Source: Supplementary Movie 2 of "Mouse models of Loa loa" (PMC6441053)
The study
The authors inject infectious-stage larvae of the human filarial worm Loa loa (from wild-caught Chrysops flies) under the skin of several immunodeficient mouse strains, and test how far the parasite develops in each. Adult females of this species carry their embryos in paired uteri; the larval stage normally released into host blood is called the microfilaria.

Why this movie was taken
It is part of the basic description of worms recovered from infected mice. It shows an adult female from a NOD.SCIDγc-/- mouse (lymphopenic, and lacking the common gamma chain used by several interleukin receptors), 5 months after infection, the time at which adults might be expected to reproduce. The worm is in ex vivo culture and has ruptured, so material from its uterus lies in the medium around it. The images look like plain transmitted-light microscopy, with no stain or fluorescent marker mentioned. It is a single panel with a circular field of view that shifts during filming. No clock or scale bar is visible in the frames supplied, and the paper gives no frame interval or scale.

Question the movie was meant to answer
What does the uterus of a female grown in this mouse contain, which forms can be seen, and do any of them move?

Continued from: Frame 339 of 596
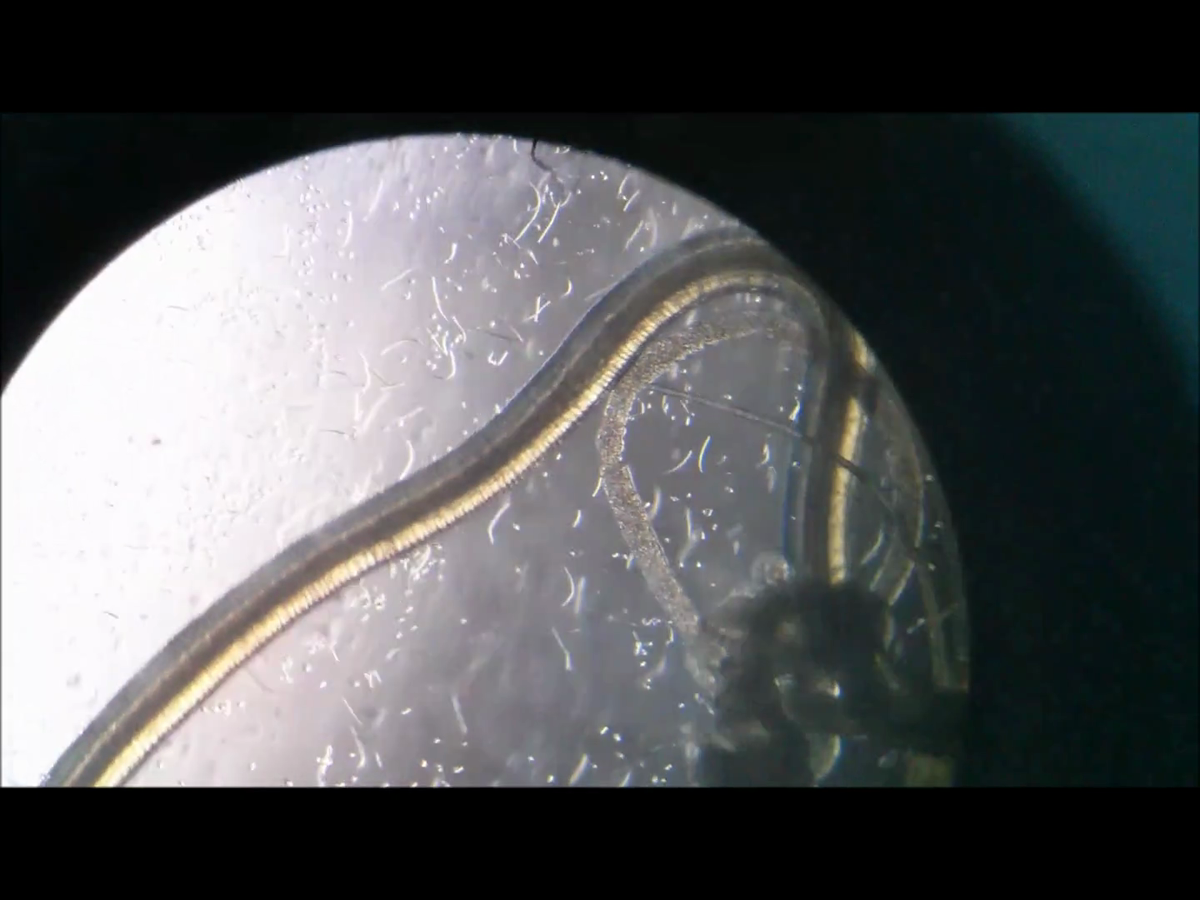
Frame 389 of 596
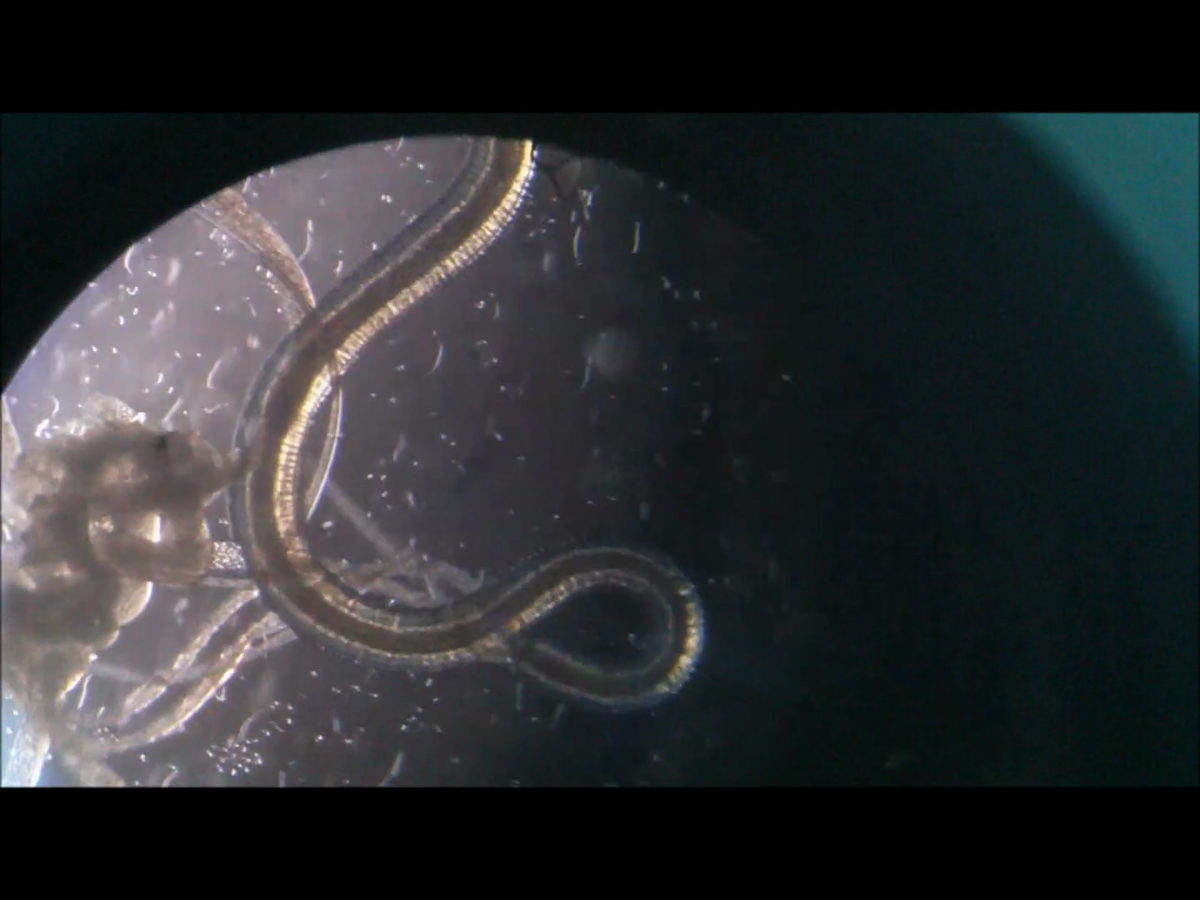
The female slides clear of the tangle while reshaping herself, so her longitudinal body-wall muscles are probably still working, although a tug on the preparation could contribute. The arm that seemed to run into the tangle swings outward early, against both the tangle and the granular tube attached to it, then settles into an S that changes little. Her body can now be followed past the tangle, through a U-bend and round a terminal hook that makes a teardrop outline. She does not end in the tangle and is not anchored by it: she had mostly been lying across it. The hook's inner limb comes back to her flank and there gives way to narrow, pale tissue, so this is probably a free end and not a self-crossing loop; it differs from the clean, tapered end seen earlier.

The tangle now looks like matted, extruded tract. Several pale tubes emerge beside and beneath her; one short piece is packed with grains, while others look thinner and flattened, perhaps because they have emptied.

Eggs and larvae streak together or go out of focus as the view shifts, so larval activity cannot be judged here.

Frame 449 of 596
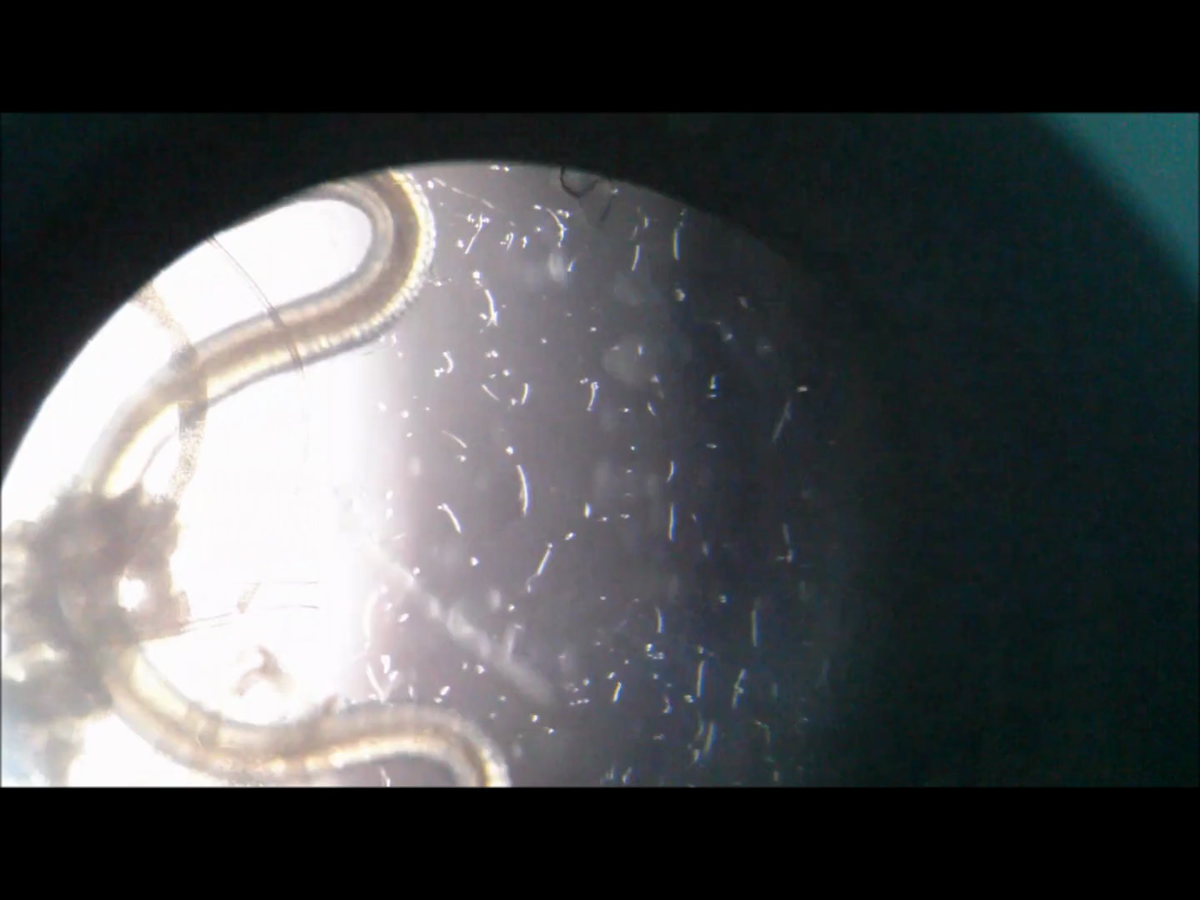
The female keeps bending and draws her middle back against the tangle, probably with her longitudinal body-wall muscles, while the egg cluster below stays put. Most of this happens early and quickly: her teardrop outline pulls inward and opens into a hairpin, then sinks more slowly. As it opens, the inner limb of the hairpin is seen to stop abruptly, with a pale, folded sleeve of tissue attached. This is probably her broken end, or a natural end with prolapsed tract. Later her far arm curls from a gentle slope into a tight hook, so different stretches of her body bend at different times. A tug from the attached tissue could add to the early shift.

Her withdrawal uncovers two extruded tubes, one granular and one thinner and smoother, which hardly change shape. The short, packed piece beside the tangle now shows a blunt end and a coarse, honeycomb-like filling, with eggs and larvae lying just beyond. It is probably a broken stretch of uterus further downstream than the finely granular tube, though no egg is seen leaving it.

Glare then hides these tubes, and the larvae newly shining farther out reflect lighting, not new activity.

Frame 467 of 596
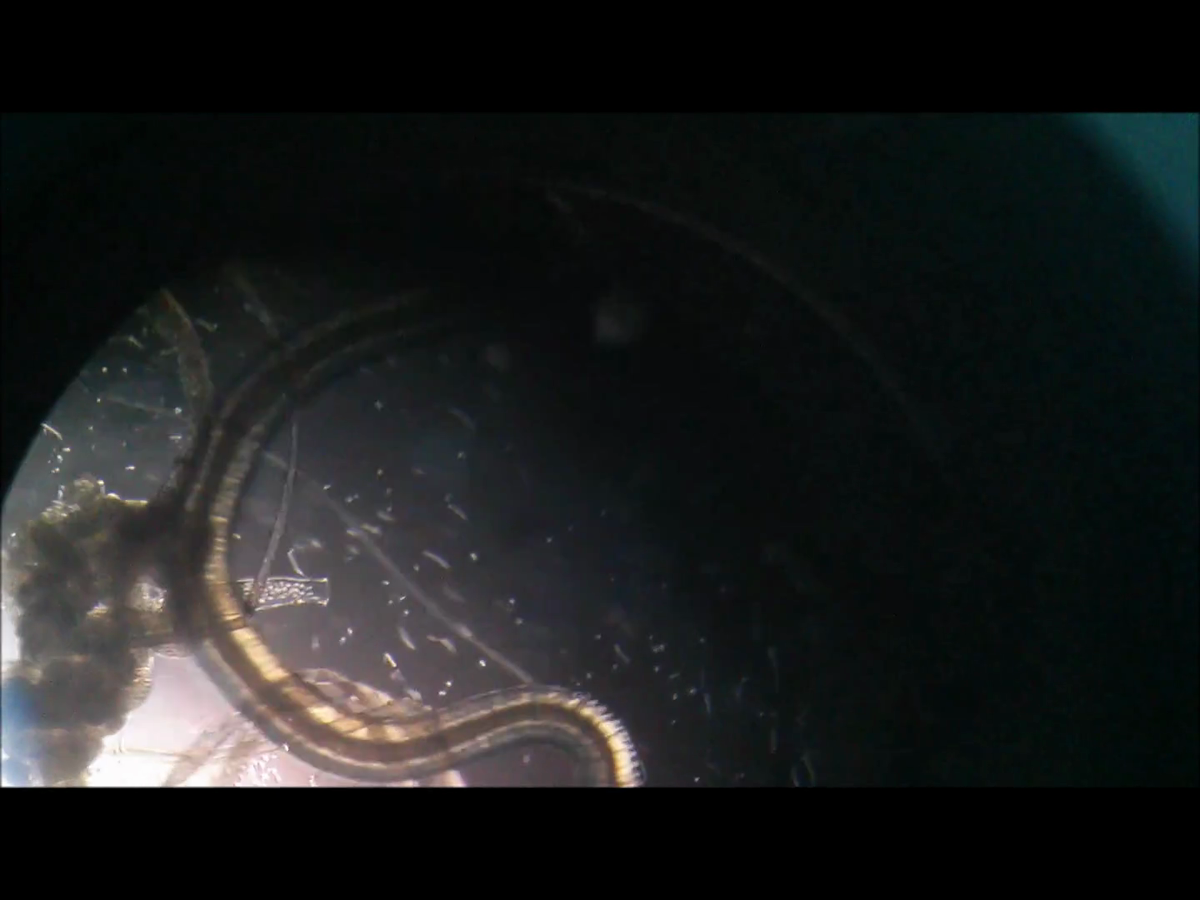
The female keeps bending and slides outward past the tangle, so her longitudinal body-wall muscles are probably still working. Her upper hook opens gradually, then that arm swings into a broad arc, fastest at the end. Her lower arm advances steadily beyond the short packed tube, keeping its own bend, while the tangle and nearby eggs hardly move. A pull from attached tissue could contribute, but it would not easily explain one stretch unbending while another stays hooked. The regular crosswise marks on her flanks are probably cuticle folds or surface relief brought out by oblique light.

As glare clears, the short tube shows a square-cut, apparently open end and closely packed rounded bodies, clearly coarser than the grains in the longer tube. This strengthens the case for a broken piece of uterus holding eggs or embryos, although none is seen leaving. A thin, smooth tube runs down to it, but any connection is unclear. The larvae revealed beside her upper arm were hidden by glare; their activity is too brief to judge.

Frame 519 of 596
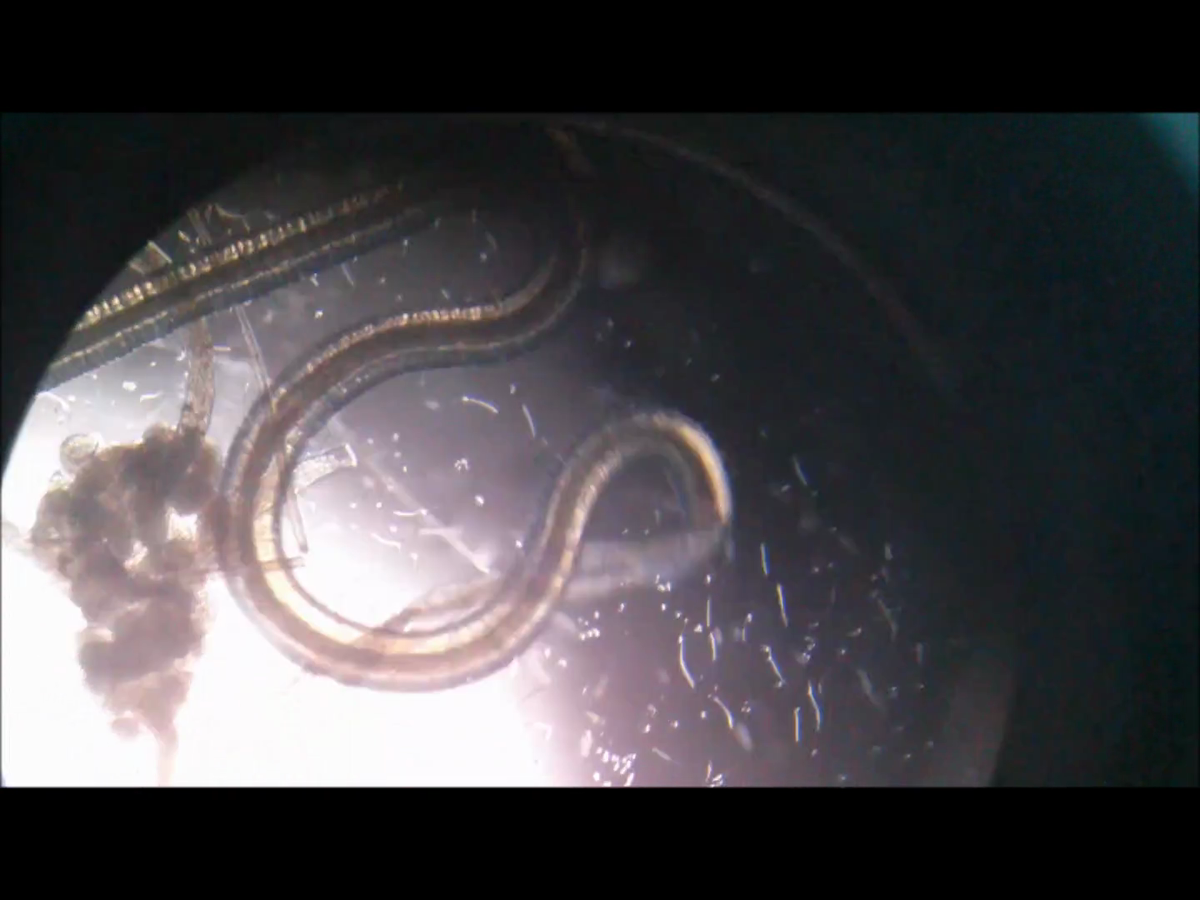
The female is coiling more strongly, probably with her longitudinal body-wall muscles. At first only her upper arm draws more upright while her lower hook stays much the same. The light then fails, and when it returns her lower arm has swung up; soon it curls into a tight crook, while the upper arm becomes an S. These changes far exceed the small shared shift of the tangle. The short uterine piece tilts and bends beside her, probably dragged; its grains are too poorly seen to say it has emptied.

At the crook, her dark, banded body gives way abruptly to a pale, translucent sleeve that was smeared as that arm swung. This is probably the same abrupt end seen when her hairpin opened, and it could be the rupture, with collapsed body wall or extruded tract trailing from it, or a natural end with prolapsed tissue. The straight banded length above is probably more of her body, though their junction is unlit and a second worm cannot be excluded.

The many larvae beyond the crook are newly lit; their activity cannot be judged.

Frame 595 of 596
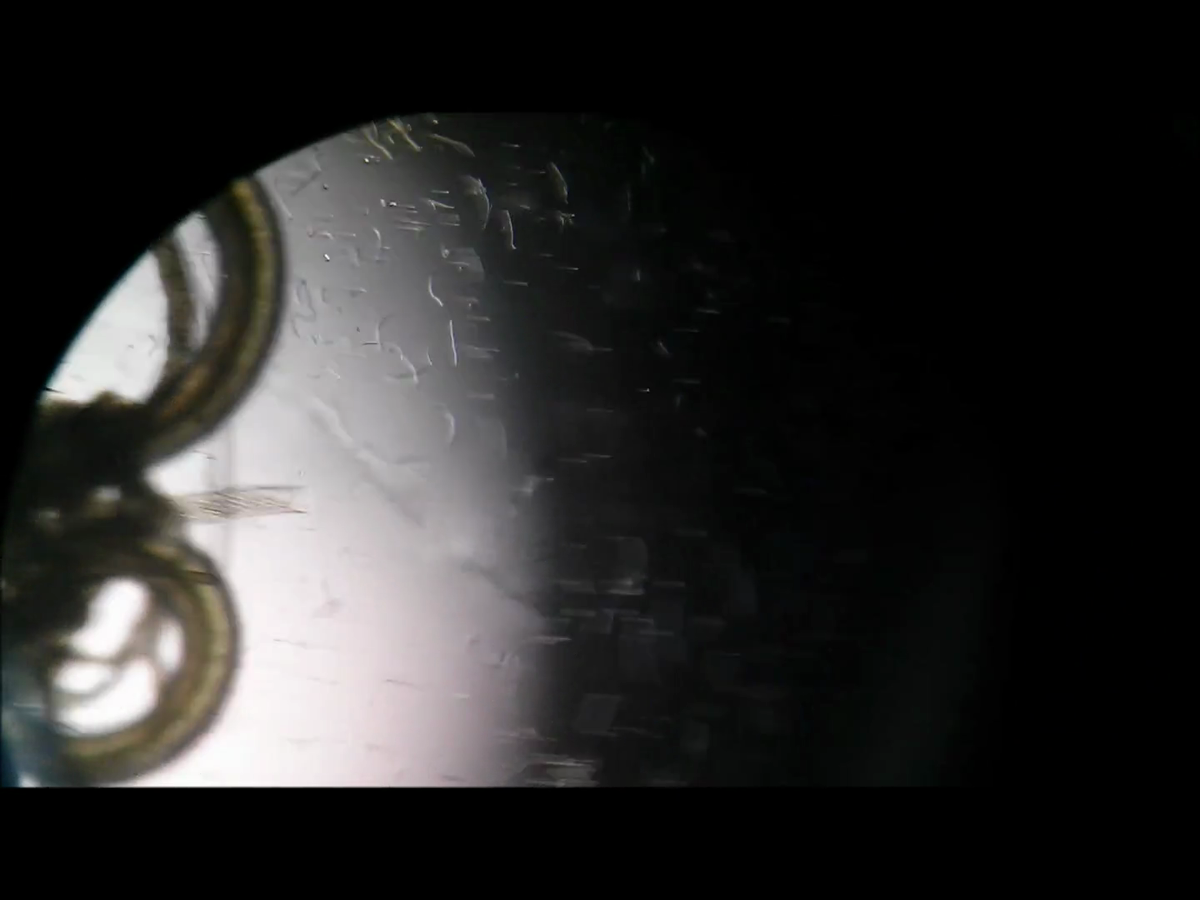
The female is drawing her coils back toward the tangle, probably with her longitudinal body-wall muscles. Her hairpin opens into a broad arc that later tightens beside the tangle, while her lower crook folds and withdraws beneath it. The eggs beyond barely shift until a final bulk jolt streaks everything, so most of this is her own movement, though attached tissue could pull too.

The upper straight length is now seen to join her through the hairpin, so my second-worm caveat for it can go. Her dark body stops at an abrupt, blunt end, and the pale sleeve resolves into several slender strands, with loose eggs lying beside them. That favours largely emptied reproductive tract over collapsed body wall. In the related Brugia malayi the vulva opens near the head (PMC3101188), so prolapse close to a natural end remains possible beside a true break. The short uterine piece still holds grains, fewer toward its open tip, so it has not fully emptied.

Out in the spill, a linked pair of larvae keeps its bends, but another beside them goes from a kink to nearly straight and then to a shallow curve, so some larvae are still active near the end. Overall, she carried eggs and elongated larvae, some of which moved; their infectivity remains untested here.

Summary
A female Loa loa moves embryos along paired uteri as they grow from rounded eggs into threadlike microfilariae. Here the rupture has mixed these stages: at frame 1 compact eggs or embryos lie among slender larvae. Some larvae bend from the start: at frames 1–16 one opens from a tight C and hooks its end, and another swings an arm, beside steady eggs. Others flex at 31–39, 51–79, 85–95, 226–232 and about 568–580, while many hold still. Around frame 81 eggs and larvae shift together, which is bulk motion. The female and probable extruded tract enter by frame 111. From about frame 120 to the end she bends, arches and coils, probably with longitudinal body-wall muscles, although tugging may contribute. A clean, tapered free end sweeps past at 281–298. She slides off a matted tangle from which granular tubes emerge (339–389), and a short, broken-looking piece stays filled with rounded bodies (449–595). Her other end stops abruptly, with pale tissue that resolves into slender strands (412–442, 512–566), and may mark the rupture. Light, glare, refocusing and shifts of view explain most apparent gains and losses of larvae. Frame numbers are the only times available.

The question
The movie answers this largely. The spill contains two clear forms, compact oval eggs or embryos and elongated larvae consistent with microfilariae (frames 1, 39, 95 and 339), so at least some embryos completed elongation in this mouse. Some larvae move: the best evidence is bending beside stationary eggs at 1–16, 51–71 and 85–95. Over a few frames many larvae look still, yet where the same egg pattern is seen at frame 13 and again at 34–47, many larvae between the eggs lie in new postures, so short views probably underestimate activity. Rest, chilling, immaturity and death cannot be separated in the still ones. Packed tubes (240, 449–467) support an origin in the reproductive tract, but no egg or larva is seen leaving one. Embryo stages, sheaths, the living fraction and infectivity are not resolved.

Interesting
The female bends strongly after rupturing (120–595). Nematodes generally bend against pressurized body fluid, so she may have sealed the break, kept pressure in some stretches, or prolapsed her tract through a natural opening; in the related Brugia malayi the vulva lies near the head (PMC3101188), which would suit tract hanging from one end. I am fairly sure she moves, unsure why she still can. Identifying which end carries the strands, perfusing dye and comparing bending with and without a muscle paralysant would test this.

The long tubes hold grains finer than eggs (240), while the short piece holds coarser bodies (467). This could be ovary or early uterus versus a more downstream stretch, preserving developmental order; oocytes of Brugia malayi are under 5 micrometres across (PMC3101188). Confidence is moderate, since focus and lighting differ. DNA staining and sectioning along each tube would stage the contents.

Active and still larvae lie side by side (89–95), which could reflect different maturity at spilling, intermittent activity or damage. The difference is clear, its cause is not. Tracking individual larvae at 37 °C under steady light, then staining for viability and sheaths, would separate these.

